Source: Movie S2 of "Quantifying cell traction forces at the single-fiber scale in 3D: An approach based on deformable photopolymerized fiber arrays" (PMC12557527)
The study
The authors use two-photon polymerization to print arrays of thin suspended hydrogel fibers, seed different cell types on them, and work out cell forces in 3D from how far each fiber is displaced from the straight line between its two anchored ends.

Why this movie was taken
It is part of the first description of adherent cells on the scaffold. Human umbilical vein endothelial cells (HUVEC) expressing Lifeact-GFP (labels F-actin) were seeded on two orthogonal fiber layers, 10 µm apart in z. The fibers are 80 µm long, of the low-exposure, highly deformable type, and coated with far-red-labelled fibronectin (shown red); the supporting walls are made of an anti-adhesive resin. Cell colour codes height: purple = lower plane, blue = upper plane. Single panel, spinning-disk microscopy. The printed clock (read as h:min) runs from 00:00 to 15:15 over 62 frames, about 15 min per frame. Scale bar 20 µm. Lateral fiber spacing is not given in the caption.

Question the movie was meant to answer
How does an endothelial cell behave on the two fiber layers over several hours, and what happens to the shape and position of the fibers?

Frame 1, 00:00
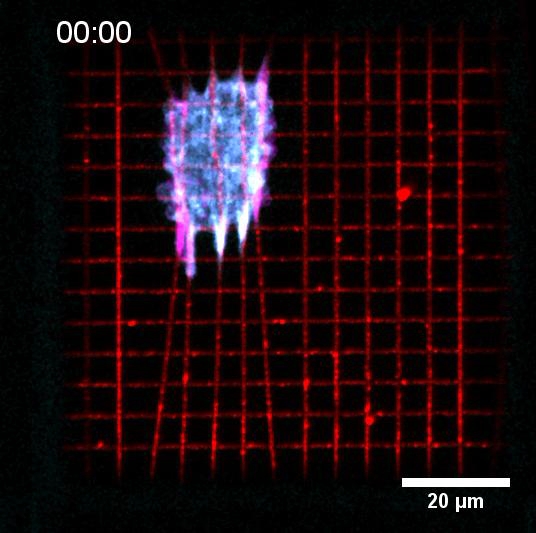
A single HUVEC is already attached to the fibronectin-coated fibers and pulling on them. Endothelial cells normally line vessels as a flat sheet on basement membrane. Here the cell can only grip thin suspended strands, presumably through integrins binding fibronectin and coupling to the actin that Lifeact-GFP reports. Myosin II contracting that actin should load the adhesions, and because both ends of each fiber are anchored, sideways bending records the pull. The movie asks how the cell spreads, grips and moves across two layers 10 µm apart, and how the fibers respond over about 15 h.

The cell spans five neighbouring parallel fibers and draws the outer ones inward by several micrometres, so they converge on the cell body while fibers beyond it stay straight. Inward bending from both sides indicates contraction across the cell's width. The crossing fibers stay nearly straight, so they seem to carry little lateral load. F-actin is dense in tapered protrusions along the gripped fibers, mainly at one end, probably where adhesion is strongest. Lower-plane signal follows the outer fibers and some protrusions, whereas the body is mostly upper-plane, suggesting that the cell bridges both layers. Rounded bulges along its flanks could be blebs or ruffles, perhaps because it is still spreading; one frame cannot tell.

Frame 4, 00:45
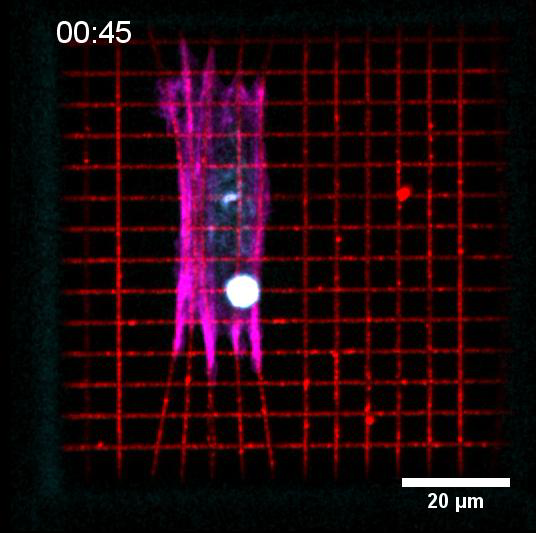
The HUVEC changes from a compact, blebby shape to a spindle stretched along the parallel fibers. It lengthens from about 40 to 60 µm and narrows slightly. It first shifts toward the nearer wall while withdrawing some far-end protrusions, then extends strongly the other way: one thin process probes far along a single fiber and partly withdraws as the neighbouring protrusions advance, so extension is exploratory. Flank blebs disappear as F-actin gathers into long bundles along the fibers, probably because fiber-bound adhesions organise stress fibers.

The actin is now mostly lower-plane, so the earlier upper-plane signal probably reflected a thick cell body; I would drop the idea that it bridged both layers. Crossing fibers stay straight, supporting this. Contraction is sustained: the cell gathers three fibers on one flank, with bending now spread along its longer body. The bright 6 µm sphere drifts from beside the cell to above it, probably a fragment or debris, not part of it.

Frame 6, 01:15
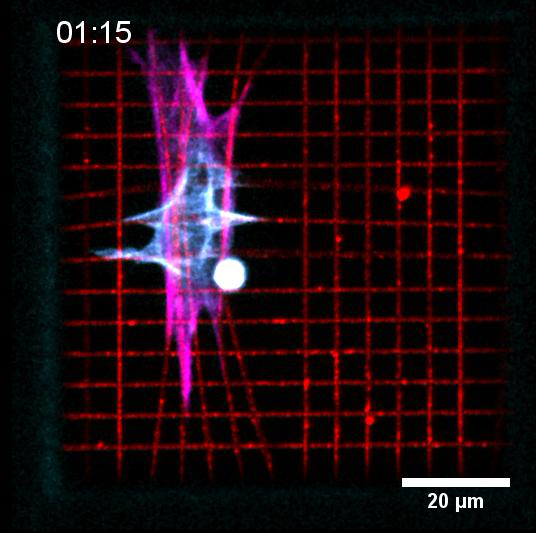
The HUVEC now engages the second fiber layer. By 01:00 its upper surface sends F-actin-rich arms about 12 µm along one crossing fiber, in opposite directions. They then shorten to tapered, concave-edged points, while a new arm advances along a neighbouring crossing fiber on one side only. Growth followed by shortening suggests that actin-driven probing gives way to contraction of fiber-bound arms. The small upper F-actin spot on a crossing fiber at 00:45 was probably first contact, so bridging, which I had set aside, is now well supported.

The crossing fibers now bend, first toward the cell's far end, then toward the nearer wall, so the net pull on them reverses within 15 min. Their dimming beside the cell may also mean displacement in z. Below, the cell narrows and draws its parallel fibers closer. Its lower-plane F-actin retreats from one flank while extending along fibers on the other, suggesting that it is redistributing adhesions rather than simply spreading.

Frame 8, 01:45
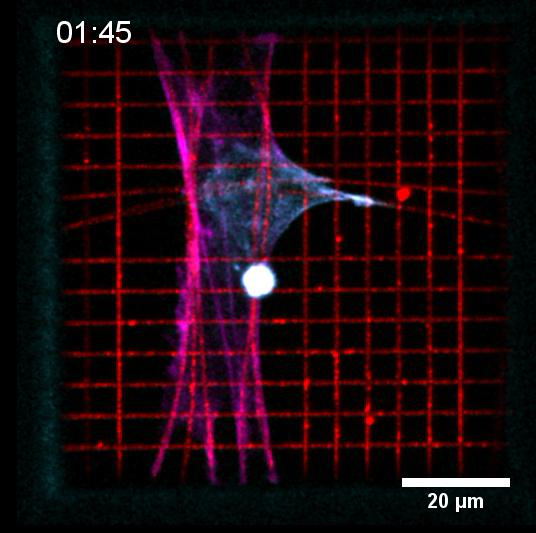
The HUVEC breaks symmetry in the upper layer. By 01:30 opposing arms stretch along crossing fibers, their concave F-actin edges suggesting a membrane held taut between adhesions. By 01:45 one arm is completely withdrawn, over 20 µm in at most 15 min, while the other keeps growing, about 25 µm in total. This regrowth shows that the shortening at 01:15 was part of continued probing, not a lasting switch to contraction. Probably the weaker adhesions failed under shared tension and polarity settled on the remaining arm.

Two crossing fibers are now drawn together toward the nearer wall. A third, let go by the cell, straightens, as does an outer parallel fiber briefly pulled about 2 µm at 01:30, so these fibers recover elastically. In the lower layer, F-actin now runs nearly wall to wall along the gripped fibers. The whole gathered set shifts toward the surviving arm, which suggests that upper-layer pull is transmitted through the cell to the lower fibers.

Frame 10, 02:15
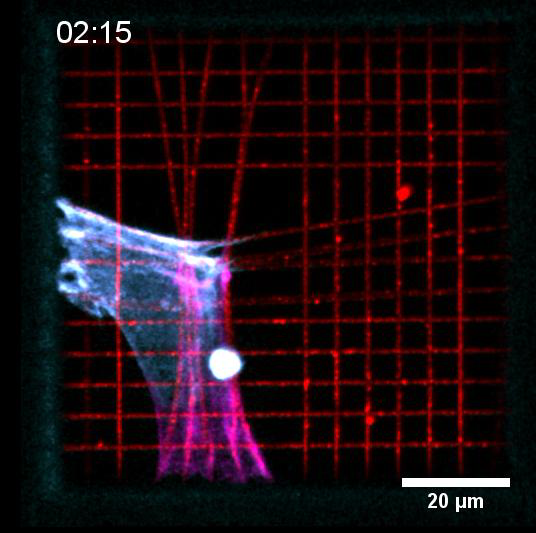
The HUVEC reverses its polarity in the upper layer, so my reading that polarity had settled on the surviving arm was wrong. By 02:00 that arm has shrunk to about 6 µm, while a broad, F-actin-rich protrusion grows along crossing fibers on the opposite flank. By 02:15 this has widened into a lamella that reaches the side wall and spans several crossing fibers, leaving thin retraction tails behind. It passes over a straight lower fiber without bending it, so it appears to grip only the upper layer.

In the lower layer the cell gives up one end of its spindle: F-actin withdraws first on one flank, then by roughly 40 µm overall, probably through adhesion release plus myosin contraction. The bared fibers stay taut and converge on the cell's new edge, so they are still held there. The uppermost gripped crossing fibers now bend about 8 µm toward the remaining spindle end, suggesting that the lower-layer grip pulls on them through the cell.

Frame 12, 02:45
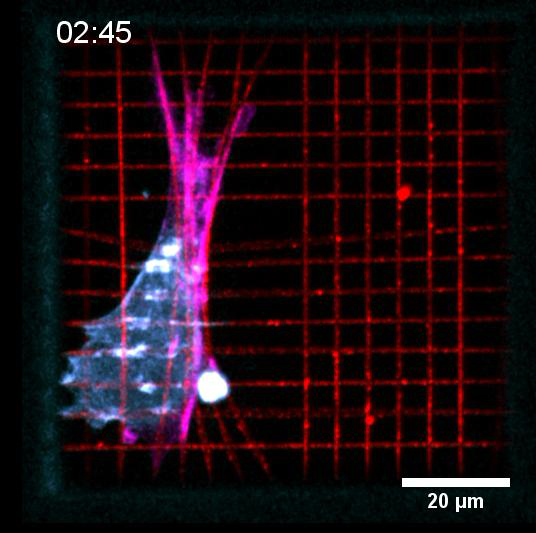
The HUVEC reverses its spindle in the lower layer while its upper-layer sheet moves toward the end the spindle is giving up. By 02:30 one F-actin-rich process has run about 35 µm back along a single bared fiber. By 02:45 it has withdrawn by several micrometres as neighbouring processes advance, repeating the earlier pattern of a pioneer followed by others. At the opposite end F-actin retreats from the outer fibers on one flank. These stay sharply bent toward the cell, so it is still pulling on them, and the bundle is drawn tighter.

Above, the cell unloads its uppermost crossing fiber in two steps: deflection eases from about 8 to 5 µm by 02:30, and the fiber is straight by 02:45, when it may carry a small actin-containing remnant. The lamella now lies across crossing fibers nearer the far wall, with dense F-actin patches lined up along them, probably at adhesions. The outer parallel fiber beneath now bows slightly toward the cell, with a small lower-plane F-actin spot on it, suggesting that it is becoming engaged.

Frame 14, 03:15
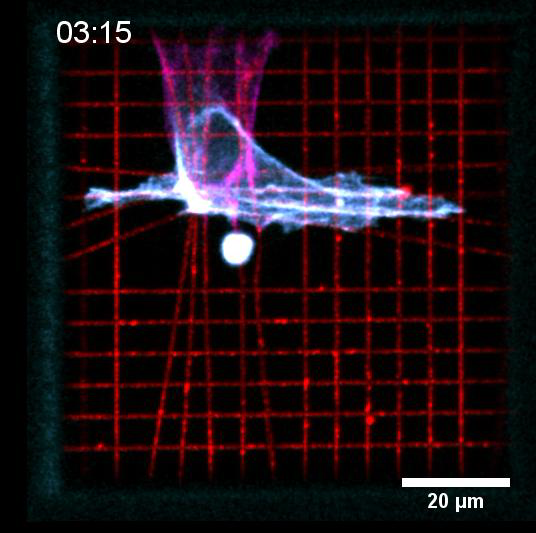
The HUVEC hauls itself along the lower fibers, then puts most of its protrusive effort into the upper layer. By 03:00 its lower-plane front fans out across five fibers to the end wall, while the opposite-end lamella contracts. F-actin patches stay on the crossing fibers and drag them toward the front, supporting the idea that they mark load-bearing adhesions. By 03:15 the rear has let go and advanced about 40 µm in 30 min. Most crossing fibers behind it spring straight, and the outer parallel fiber that bowed is also straight.

A new upper-layer arm, about 12 µm long at 03:00, gains another 30 µm or so by 03:15. With a shorter arm opposite, it spans about 70 µm. Long F-actin bundles run through it, and several crossing fibers are gathered into it, one pulled about 8 µm. The lower fibers spread apart and F-actin there thins, so load has probably shifted upward. The sphere has followed the rear and now meets a thin strand, so it is probably tethered, not free debris.

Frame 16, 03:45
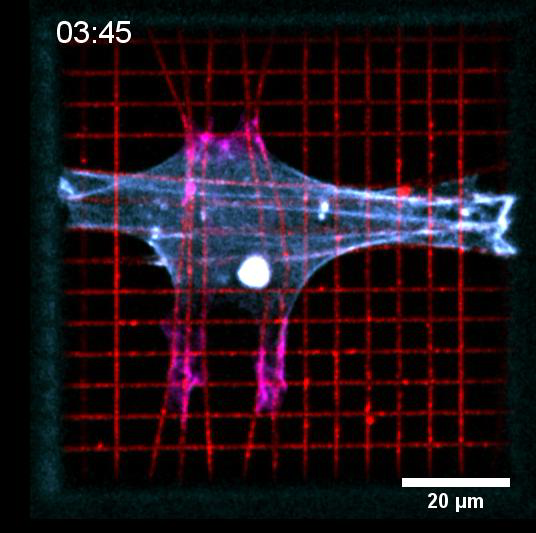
The HUVEC spreads fully across the upper layer while reversing direction again in the lower one. By 03:30 its upper-layer arms reach both side walls, a span of about 80 µm; by 03:45 the narrow gathered body has opened into a broad sheet with thin longitudinal F-actin bundles and concave edges, suggesting a membrane under tension between adhesions.

In the lower layer, the former front backs about 16 µm off the end wall, first concentrating F-actin along one group of fibers, then losing most of it. Those fibers stay sharply pinched at the retreating edge. At the opposite end one process advances along a single fiber, then two separate groups of processes extend, again a pioneer followed by others.

The crossing fiber that was bent about 8 µm relaxes to about 2 µm and its inner neighbours to 1 µm or less, while the outermost gripped fiber on the other flank is drawn further in, from about 2 to 4 µm. A one-sided drag has thus become a more balanced pull in which the sheet contracts across its own width; tension along the fibers would not show. The sphere now overlaps the cell body, consistent with attachment.

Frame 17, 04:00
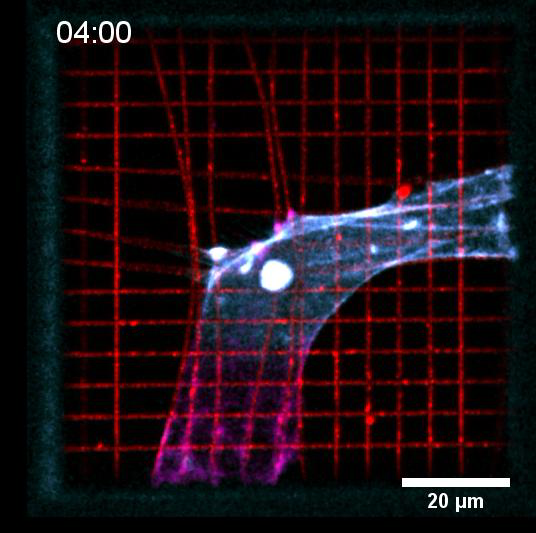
The HUVEC resolves its four-way stretch into an L-shape, keeping one arm per layer. In the upper layer one arm lets go and retracts over 25 µm, leaving thin tails and a dense F-actin knot, while the opposite arm holds its wall and widens. In the lower layer the rear withdraws about 20 µm as the two groups of processes ahead advance roughly 13 µm to the end wall and merge into a sheet across the fibers.

A thick F-actin band now runs along the trailing edge into the surviving arm, with small lower-plane patches where it meets fibers. It is probably a myosin-loaded cable, carrying tension between the two grips as weaker adhesions fail.

The lower fibers bend toward the surviving arm behind the body, again suggesting that upper-layer pull crosses the cell. Several crossing fibers tilt toward the lower-layer front at the tails, so these remnants probably still bear load. The balanced pull inferred at 03:45 was therefore short-lived.

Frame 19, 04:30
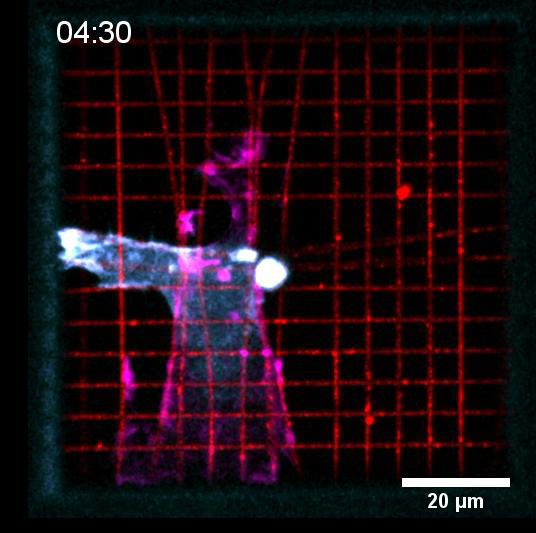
The HUVEC swaps its upper-layer arm to the opposite side. By 04:15 the surviving arm narrows to a point, with its F-actin drawn into bundles and thin tails near the wall; by 04:30 it is gone, a withdrawal of roughly 40 µm overall that probably began with loss of the wall-end adhesions under tension. In the last 15 min a new arm extends about 20 µm to the other wall along crossing fibers that still carried the old retraction tails, so those remnants may have served as footholds.

With the arm gone, the lower fibers lose their lean toward it, the gathered pair swinging back about 6 µm, and now pinch in from both flanks. This strengthens the case for pull crossing the cell between layers.

Lower-layer F-actin also reappears at the abandoned end, with a process about 20 µm along the gathered pair, while the opposite front widens onto another fiber. That fiber bows slightly beside an F-actin patch, probably a new adhesion.

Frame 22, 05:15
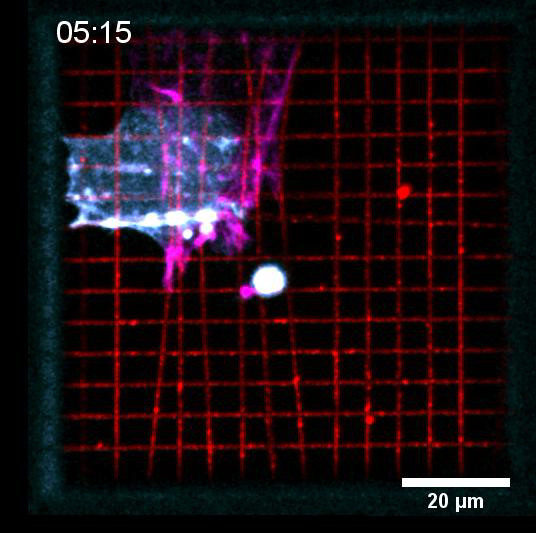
The HUVEC reverses in the lower layer and carries its upper-layer grip along. The process on the gathered pair reaches the abandoned end wall by 04:45, advancing about 19 µm, and then widens across neighbouring fibers. The old front thins and narrows but lets go only after this contact, its F-actin edge withdrawing roughly 40 µm by 05:15. New grip before release probably lets contraction haul the body forward.

At 05:00 the lower fibers are bundled tightly at the withdrawing edge; 15 min later they have spread and partly straightened, so much of that load is gone. Two crossing fibers still tilted toward the old front then swing back, one now leaning slightly toward the new front.

The upper arm more than doubles its width at the wall. A beaded F-actin bundle along its trailing edge resembles the 04:00 cable, probably again under myosin tension. The sphere stays behind as the cell leaves, so my attachment reading is weakened; it may be held by a fiber or remnant.

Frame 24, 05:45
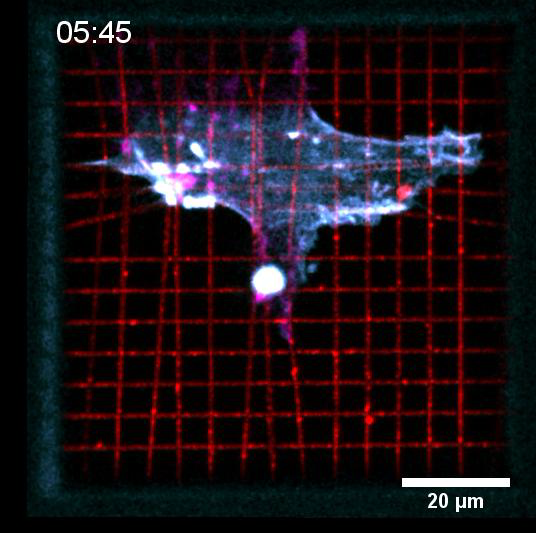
The HUVEC reverses its upper-layer polarity again and reopens the lower-layer end it had just left. By 05:30 a narrow arm probes about 11 µm along the crossing fibers, opposite the wall-bound arm. It then gains another 26 µm or so, nearly reaches the other wall and broadens into a lamella. The old arm narrows before shrinking to a thin tail, its F-actin collecting in dense knots, so protrusion and release overlap. These knots hold two crossing fibers about 4 µm out of line, probably as still-loaded adhesions.

In the lower layer the processes first shorten, then one grows about 25 µm along a single fiber past the sphere, while F-actin at the opposite wall thins to one main strand. The outer two fibers on the old arm's side are now drawn inward and the cell's leading flank fiber partly straightens, supporting pull crossing between layers. Fibers beneath the new arm stay straight, so it grips only the upper layer.

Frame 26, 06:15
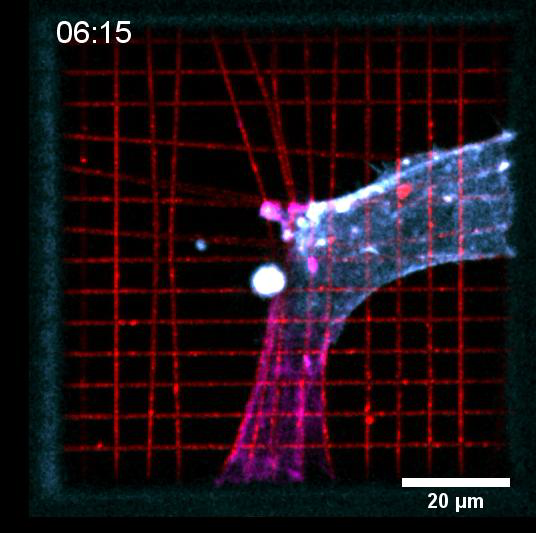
The HUVEC completes its double reversal, releasing old grip while the new one is still forming. By 06:00 the new upper-layer arm spans the last few micrometres to its wall, F-actin strands ending there, while the opposite arm withdraws. The lower-layer front advances about 23 µm almost to its end wall. In the same 15 min the former lower-layer end leaves its own wall and its old flank retreats sideways, so extension and release overlap here. That end's edge then withdraws a further 20 µm or so by 06:15, when the new front fans out across the end wall.

The resulting L-shape closely repeats that of 04:00, with one arm per layer held at the same two walls and dense F-actin again along its trailing edge, probably a contractile cable. At the corner, F-actin knots pull lower fibers about 9 µm toward the upper arm, while crossing fibers lean toward the lower front. This two-way bending strongly supports force passing between layers through the cell.

Released outer lower fibers straighten, showing elastic recovery. A small actin-positive spot remains outside the cell, probably a shed remnant; the sphere stays put, so the scaffold probably holds it.

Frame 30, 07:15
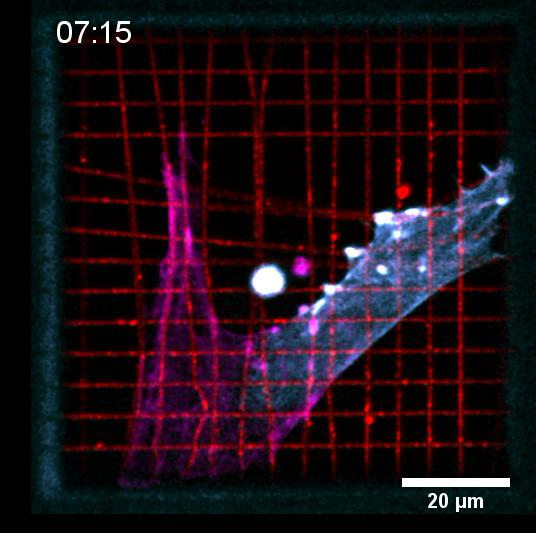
The HUVEC transfers its lower-layer grip sideways onto new fibers while the trailing corner gives way. By 06:45 the lower-layer sheet spreads beside the end wall onto fibers away from the upper arm, probably because fibers move little near their anchors, making gaps easier to bridge. From there paired F-actin-rich processes climb back along two fibers, about 20 µm per 15 min, reaching some 65 µm by 07:15. Newly held fibers bend up to about 5 µm toward the cell, so traction follows quickly.

The old corner withdraws stepwise, and its lower fibers swing back as the trailing band breaks into F-actin patches on successive crossing fibers, with concave edges between them. One crossing fiber is kinked sharply at 07:00 and straight 15 min later, so adhesions along this edge probably fail one by one under load. A lower-plane actin remnant stays behind. By 07:15 the lower sheet also withdraws beneath the upper arm, which narrows at its wall, suggesting weakening there.

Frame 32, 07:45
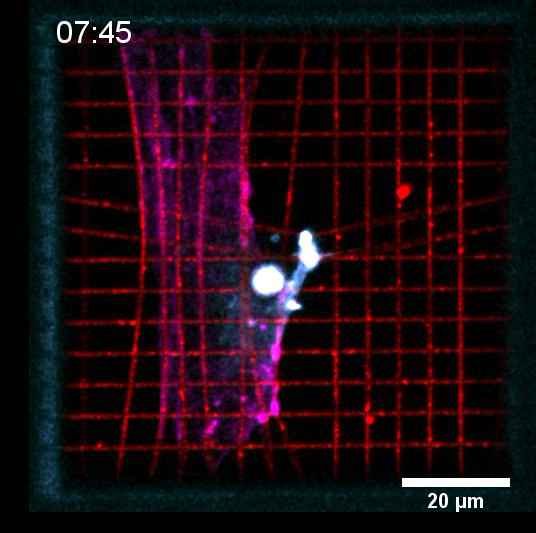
The HUVEC trades its upper-layer arm for a wall-to-wall hold on the lower fibers, again making new grip before releasing the old. By 07:30 the paired processes near the far end wall while the upper arm, still touching its side wall, narrows and bundles its F-actin. By 07:45 the lower front has opened into a thin sheet across the gripped fibers, and the arm has retracted about 40 µm in at most 15 min. This supports weakening at the wall; probably those adhesions failed and tension stored in the arm drove the recoil.

The arm collapses to a short stump with dense F-actin knots, which still pull two crossing fibers some 5 to 7 µm out of line, so not all upper-layer adhesions have failed. The next crossing fiber, let go, springs straight.

In the lower layer the outer flank fiber bows about 4 µm inward, and a fiber opposite bends toward F-actin patches along the trailing edge, showing contraction across the sheet. The older end has begun to withdraw from its wall.

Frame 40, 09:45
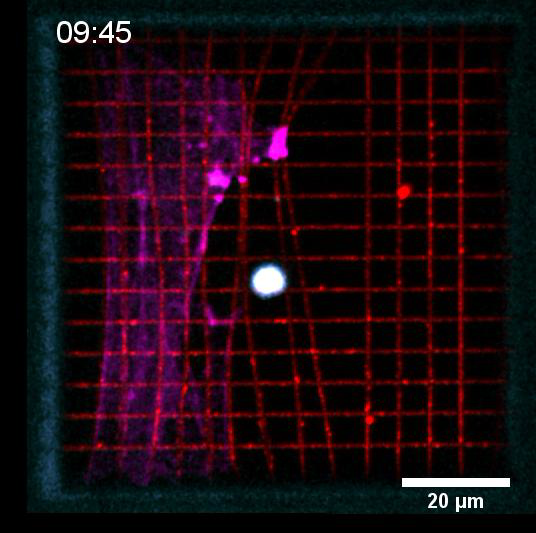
The HUVEC gives up the upper layer and becomes a single-layer cell, then swings its body across the lower fibers. By 08:00 the upper stump is gone and all crossing fibers are straight; they stay so even where the cell lies beneath them, so its sideways pull is now confined to the lower layer.

The older lower end withdraws about 45 µm from its wall by 08:30 while the opposite sheet widens along its end wall, so the wall-to-wall hold was brief. F-actin knots sit where the retreating edge meets gathered fibers, probably adhesions resisting contraction. A narrow process then runs back along the outer flank, reaches the abandoned wall by 09:00 and broadens to about 26 µm, again pioneer before sheet.

Only then does the far flank withdraw. A smooth, concave F-actin bundle, probably a tensile cable, links both regions at 09:00. By 09:45 a nearly isolated knot still pulls fibers up to about 9 µm, while a thin process probes sideways. The sphere stays as the cell leaves, strengthening the case that the scaffold holds it.

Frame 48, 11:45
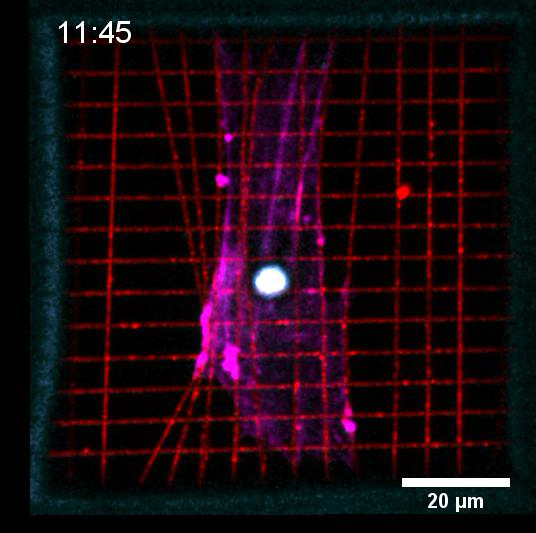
The HUVEC crosses sideways to new lower fibers, using the end wall as its bridge. By 10:30 the knot has released, the far end has withdrawn over 20 µm, and F-actin is advancing beside the retained wall. By 10:45 the sheet spans about 50 µm there, and a process climbs roughly 25 µm past the sphere. It reaches the opposite wall by 11:15, about 15 µm wide, and widens to about 20 µm. Here the old end began withdrawing before the new process appeared, so grip before release is not a fixed sequence.

The old flank retreats down its fibers, lets go of the wall, and becomes a dense F-actin rear that draws fibers up to about 10 µm inward by 11:45, probably as myosin-driven contraction works against remaining adhesions. Fully released fibers straighten; actin remnants stay behind.

Between 11:15 and 11:30 one corner of the scaffold shifts outward, away from the cell, by about 3 µm and stays there. The crossing fibers anchored near it tilt slightly but stay straight, so this is probably scaffold deformation from outside, not renewed upper-layer grip.

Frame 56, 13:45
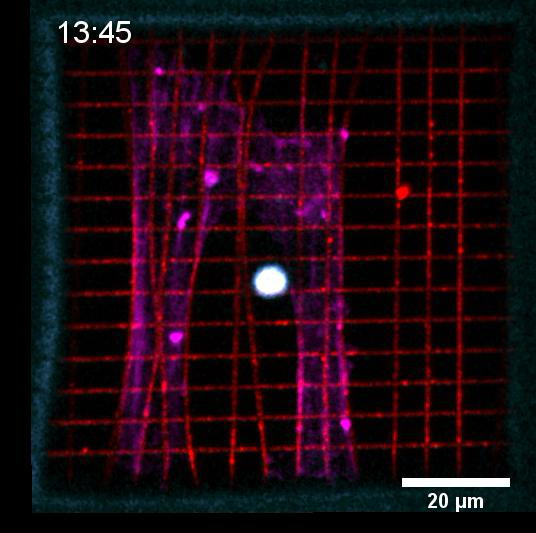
The HUVEC pulls in one end, then re-extends as two processes on separate groups of lower fibers. By 12:30 it widens at the retained wall to about 43 µm, while the dense F-actin rear draws back some 30 µm without a new hold there. By 12:45 one flank withdraws faster, opening a concave arch, and released fibers straighten.

Upper-plane signal at 13:00 in the shorter lobe probably reflects a thickened, contracted body, since the crossing fibers beneath stay straight. By 13:30 both lobes have sent out long processes, the shorter one about 60 µm in 30 min, and by 13:45 both reach the far end wall. Cytoplasm bridges them, and one corner of the old end has withdrawn some 19 µm.

The cell also recruits a previously straight flank fiber, now bowed about 4 µm inward. Two central fibers remain paired beyond the arch edge, so they may have stuck together.

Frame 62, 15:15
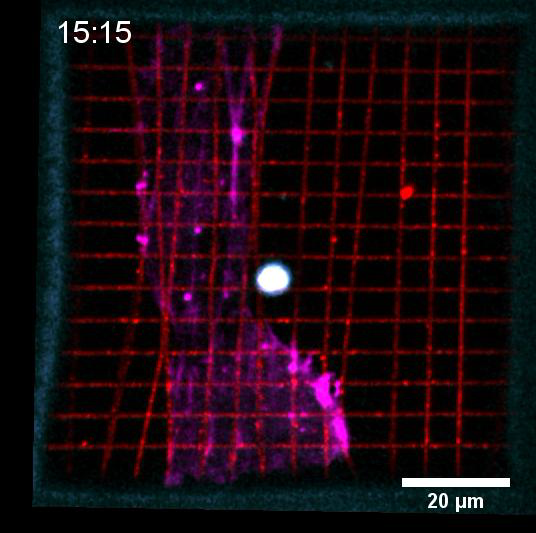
The HUVEC swaps ends again, then merges its two lower processes into one sheet. By 14:15 the shorter lobe's rear withdraws roughly 28 µm, leaving only a faint link to its neighbour; the longer lobe also leaves its wall. One process then returns along the central gathered fibers to that wall by 14:30, and the hold widens to about 25 µm by 15:15.

The lobes join first along the opposite end wall. Cytoplasm then fills the gap upward and closes it by 15:15, again consistent with easier bridging near anchors. Dense F-actin collects at the slowing diagonal rear, probably where contraction meets persistent adhesions. One outer flank lets go of the end wall, but its fibers stay pinched against the cell edge; the opposite corner gives up its outermost fiber, which springs straight.

The whole cell reads as upper-plane at 14:15, but the sphere drops out of view and the crossing fibers dim by more than half in that one frame, so this is a focus shift, not renewed grip. At the movie's end the cell is still repositioning and pulling, not settled.

